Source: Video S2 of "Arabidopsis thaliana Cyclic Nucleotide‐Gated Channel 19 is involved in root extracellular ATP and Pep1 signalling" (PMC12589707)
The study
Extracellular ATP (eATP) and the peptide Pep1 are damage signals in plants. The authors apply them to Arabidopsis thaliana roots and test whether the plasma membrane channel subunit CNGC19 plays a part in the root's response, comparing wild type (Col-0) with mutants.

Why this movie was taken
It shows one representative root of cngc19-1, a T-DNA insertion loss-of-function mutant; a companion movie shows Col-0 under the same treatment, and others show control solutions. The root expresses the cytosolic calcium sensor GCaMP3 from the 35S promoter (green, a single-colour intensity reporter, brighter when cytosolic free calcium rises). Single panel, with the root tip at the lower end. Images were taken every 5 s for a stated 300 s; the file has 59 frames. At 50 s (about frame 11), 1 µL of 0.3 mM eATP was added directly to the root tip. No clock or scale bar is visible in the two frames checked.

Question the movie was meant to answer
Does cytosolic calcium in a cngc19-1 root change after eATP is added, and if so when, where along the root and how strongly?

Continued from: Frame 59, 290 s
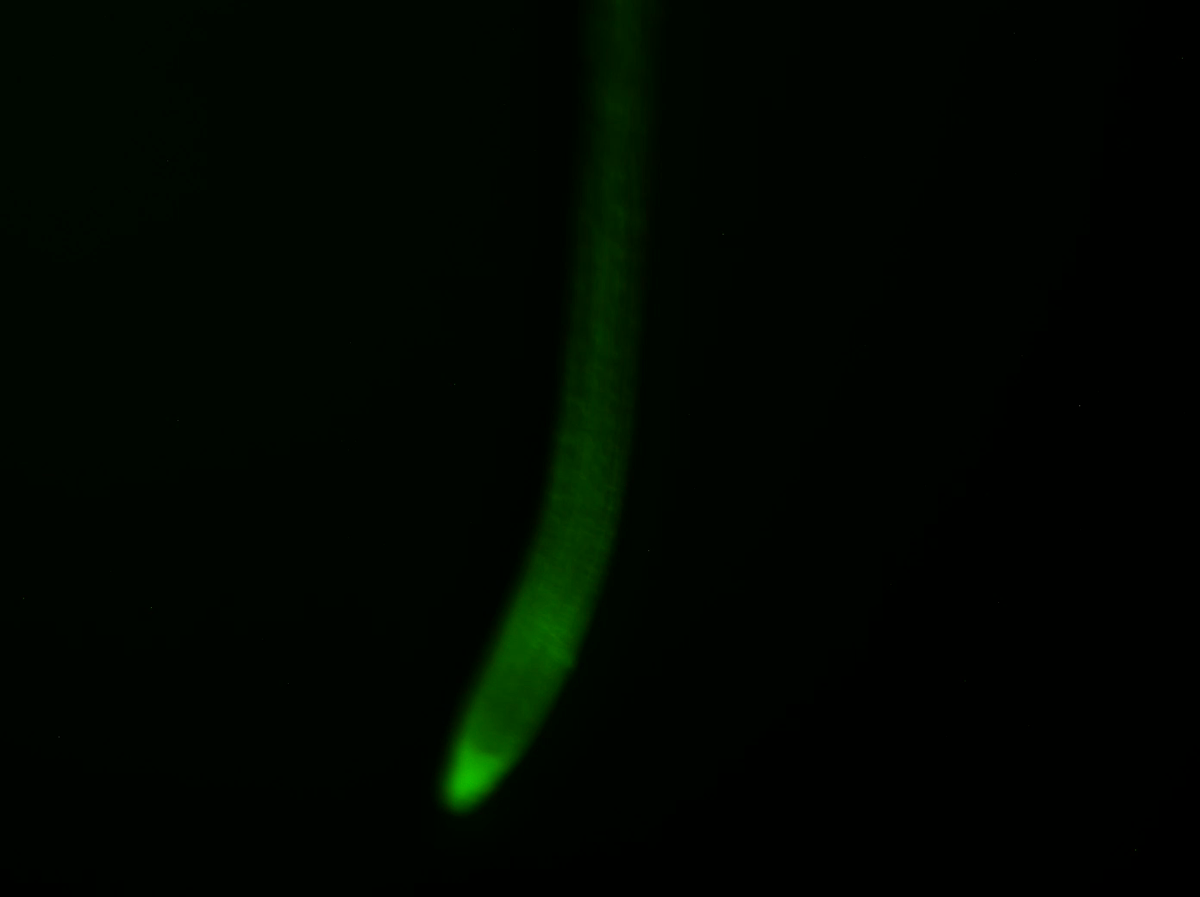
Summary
Root cells keep cytosolic calcium low, so opening plasma membrane channels lets calcium flow in, and GCaMP3 brightens. In other work, extracellular ATP triggers this entry in roots through the receptor P2K1 (PMC6943698). This cngc19-1 root was quiet until the drop at 50 s. By 55 s the older root brightened while the tip did not, and by 65 s this rise had advanced tipward to the transition zone. A sodium chloride drop on the same mutant does much the same, so touch or fluid disturbance is its likeliest cause. At 60 s the outer cells around the meristem, probably lateral root cap and young epidermis, rose strongly, which salt did not cause. By 65–70 s inner tissue responded, and the upper meristem rose last, between the two advancing responses. The extreme cap joined late, rising from about 70 s to a maximum near 105–110 s while the meristem was already recovering. Between about 120 and 165 s a weak second rise passed tipward along the central files of the elongation and transition zones. From about 185 s the older root's outer layers slowly regained some signal. The cap stayed clipped until about 245 s and was still falling at 290 s, when every region remained above its starting level. Pumps and exchangers probably drove the recovery.

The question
Yes: cytosolic calcium rises after eATP without CNGC19. The ATP-related part is at the tip: it starts at 60 s, 5–10 s after addition, is strongest in the distal shell and cap, and fills the meristem by 70 s, to at least three to four times resting. It decays from about 80 s, except in the extreme cap. The salt control of this mutant leaves the meristem near rest at these times, so touch alone does not explain it, and the supplement states that the eATP response exceeds control in both genotypes. The older-root rise at 55 s also occurs with salt and should not be credited to ATP. The one Col-0 root under ATP shows the same order, older root first and then tip shell, with a tip rise of similar apparent size, followed by a larger second rise in its older root and transition zone than this mutant's. Both tips clip and the sensor gives only relative intensity, so two single roots cannot show whether loss of CNGC19 weakens the response; replicates are needed.

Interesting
First, two responses converged: one from the older root moving tipward, one from the treated tip, meeting in the upper meristem. High confidence in the order, moderate that the first is mechanical. Test with ATP perfusion without movement, a p2k1 mutant and a ratiometric sensor.

Second, the extreme cap touched the drop yet rose 15–20 s after the shell behind it and peaked some 40 s after the meristem. Its outermost cells may sense ATP weakly, or receive a signal from inside. High confidence in the delay, low in the cause. Test with P2K1 reporters, cap-specific sensors and unclipped confocal imaging.

Third, the weak second rise in the central files moved nearly two root widths tipward in about 35 s, much slower than the first response. It could be the second phase known for ATP in roots, reduced here, or an echo of touch, since salt-treated roots also show late rises. Fairly confident in the event, unsure of its cause. Test with replicate Col-0 and cngc19 roots, and with stele-specific sensors.

Fourth, the meristem's two flanks peaked at different times, and the later one stayed brighter until about 115 s. Uneven wetting is likeliest; bending, which stretches one side and compresses the other, is possible. Test with dye-marked ATP and controlled bending to either side.

